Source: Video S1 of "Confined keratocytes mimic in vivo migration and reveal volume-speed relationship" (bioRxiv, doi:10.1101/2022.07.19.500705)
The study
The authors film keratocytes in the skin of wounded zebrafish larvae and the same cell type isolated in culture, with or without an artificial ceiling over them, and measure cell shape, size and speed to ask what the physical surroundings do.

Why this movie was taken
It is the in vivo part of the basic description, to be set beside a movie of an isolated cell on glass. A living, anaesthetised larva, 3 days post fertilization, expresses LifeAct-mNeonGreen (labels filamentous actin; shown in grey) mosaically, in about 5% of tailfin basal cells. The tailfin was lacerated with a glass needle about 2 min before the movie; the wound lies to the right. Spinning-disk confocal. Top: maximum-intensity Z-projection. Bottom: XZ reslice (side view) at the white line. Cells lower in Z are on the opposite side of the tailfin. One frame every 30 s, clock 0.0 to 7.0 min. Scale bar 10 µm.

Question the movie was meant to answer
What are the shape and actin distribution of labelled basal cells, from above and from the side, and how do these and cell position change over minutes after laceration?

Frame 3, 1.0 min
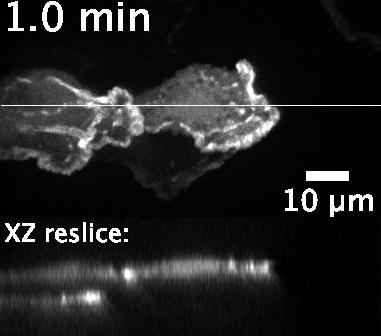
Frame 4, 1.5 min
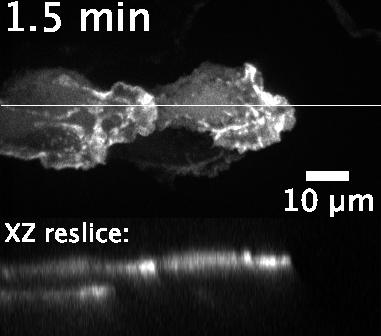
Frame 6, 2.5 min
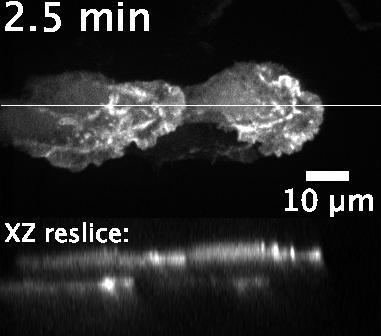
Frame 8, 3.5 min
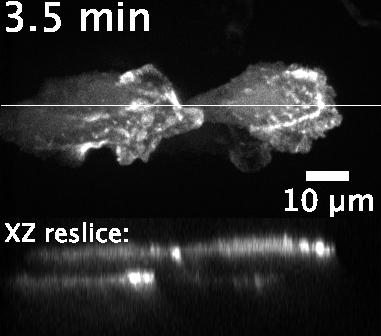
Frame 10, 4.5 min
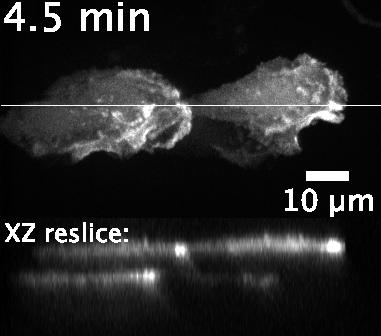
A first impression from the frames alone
The internal ridge keeps the angular outline of the original cell front: possibly a carried junctional belt with lamellipodium growing beneath a neighbour. Seen: at 0.0 min the front is an angular actin band. By 2.0 min a zigzag internal line, with a front corner, a central angle and an oblique flank segment, resembles that outline, while thinner protrusion surrounds it. It moves forward with the cell and loses definition around 4.0-4.5 min. In profile at 1.5-2.5 min the peaks stand toward the outer side of the slab, while the tip ahead looks slightly lower. Established: cells in epithelia can extend cryptic lamellipodia beneath neighbours while keeping more apical junctions. Inference: the ridge may be the former cell-cell border, carried at the pace of the moving sheet. This differs from the notes' fold, contractile arc and body-boundary readings, and would make the apparently free front a cell still joined to unlabelled neighbours.

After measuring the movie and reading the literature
Actin line rides with cell as front outgrows it
In one skin cell crawling to a wound in a living fish larva, an actin line just inside the cell's original lower side border keeps its place on the moving cell body for 3.5 minutes while the cell edge spreads up to about 8 micrometres beyond it and then draws back, but the movie cannot show whether the line is a junction with a neighbour.

First, what speaks against the claim. The tests that would show a junction (a junction marker, labelled neighbours, finer side view) cannot be run on this movie. The original angular outline is not kept as a whole: the upper front part falls back about 5 µm and re-forms within two minutes, the outline fits the line no better than its mirror image, and by frame 8 the line is a rounded C. All evidence is one cell in one larva.

What survives is narrower. Before injury, basal cells carry actin evenly along their junctions; within two minutes of a wound that border starts to protrude (PMC7721437). In this lead cell a bright line appears just inside the old lower side border, 1-2.5 µm from it; at frame 2 an inner and an outer line are already separate. From frame 3 to frame 10 the inner line keeps its place relative to the cell body in 8 of 8 frames, at 5.0-5.6 µm, while the body travels 17-18 µm along the flank and about 4 µm across it. Five alternative body tracks give a total range of 0.6-1.0 µm, and the averaged line beats shuffled alignments in all five; leaving out the sideways body motion destroys it. Over frames 2-5 alone this distinction could not be made. Meanwhile the cell edge advances from 7.7 to about 13.5 µm, then retracts to about 7 µm. One ruffle in the same cell moves about 4 µm rearward relative to the body in one minute, so the flank line is not behaving like that ruffle.

The side view does not settle the layering. Peaks lie toward the outer side and the slab ahead is thinner, but the same taper exists at frame 1, and the authors warn of tailfin tilt.

I favour a body-anchored actin line where body meets lamellipodium (about 50%). It fits Fig. 1C, and a confined isolated cell has such a boundary without neighbours, though no actin label. An isolated LifeAct cell lacks a bright line there. A junction belt is about 22%: E-cadherin is apico-lateral in these cells, and cryptic lamellipodia occur. A ruffle is likeliest for the upper segment. What anchors the line is untested.

The paper prints three of these frames in Fig. 1A and speaks of ruffling; I found no description of the line's motion. The nearest parallel for the junction reading is endothelial junction-based lamellipodia, where ZO1 stays at the old junction (PMC6119192). Decisive test: mosaic LifeAct with a junction marker in all basal cells; the junction reading fails if no junction lies on the line.

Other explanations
1. Apico-lateral junction belt with a cryptic lamellipodium growing under the neighbour: about 22%. FOR: LifeAct is uniform at cell-cell junctions before wounding and the static border becomes protrusive within 2 min (PMC7721437); E-cadherin is apico-lateral in basal cells at 48 hpf (PMC6975926); source Methods report cryptic lamellipodia in these clusters; line starts near the old border and is body-fixed. AGAINST or missing: the needed tests (junction marker, labelled neighbour, better axial resolution) cannot be run here; line is inside, not on, the border; upper part remodelled within a minute; shape match to the old outline not specific; line fades by frames 10-11. 
2. Dorsal ruffle or lamellipodial wrinkle: about 20% for the whole line, and likeliest for the upper segment, a knob at frames 2-4 that falls back quickly. FOR: paper reports in vivo ruffling and cites wrinkles of the actin sheet. AGAINST for the flank: a bright shoulder bar in the same cell goes x = 285, 270, 260 in frames 13-15 while the body goes 265, 260, 257, about 4 µm rearward relative to the body in 1 min; the flank line drifts at most 0.25 µm/min. That control is one bar. 
3. Contractile actomyosin arc or other: about 8%; no myosin signal to test. 
4. Drift, projection overlap or opposite-side cell: unlikely; peaks are in the upper slab of the side view.

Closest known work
PMC7721437 (Kennard and Theriot 2020, passages opened), the nearest: same tissue, wound and probe; LifeAct at junctions, static border starts ruffling, then lamellipodia. Left as new: the body-frame measurement of an internal line in one cell; its videos were not seen. 
PMC6119192 (passages opened): zebrafish endothelial junction-based lamellipodia; ZO1 stays at the old junction while F-actin and VE-cadherin protrude, and a second junction forms. Same logic as the proposed belt; differs in tissue, timescale and in having junction markers. 
PMC6975926 (passages opened): E-cadherin apico-lateral in zebrafish basal epidermis at 48 hpf; plausibility only. 
PMC8784505 and PMC7815704 (openings of abstracts only): cryptic lamellipodia in cultured epithelium; endothelial junction-associated lamellipodia.

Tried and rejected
Rigid preservation of the whole angular outline: rejected. Automatic outline fitting: dominated by edge band and clutter. Background registration for tissue drift: unreliable after frame 6, so speed over the basement membrane is not claimed. Side view as evidence for 'beneath a neighbour': rejected, taper precedes the ridge and the panel clips. Retrograde ruffle for the flank line: disfavoured by the moving bar. My first precision, about 0.3 µm, was narrowed to 0.6-1.0 µm after repeating with all body tracks; a no-normal-motion control was added and lost the line. The edge-aligned average is also sharp (2.17), but at 1.3 µm from the edge, which is the edge band itself.

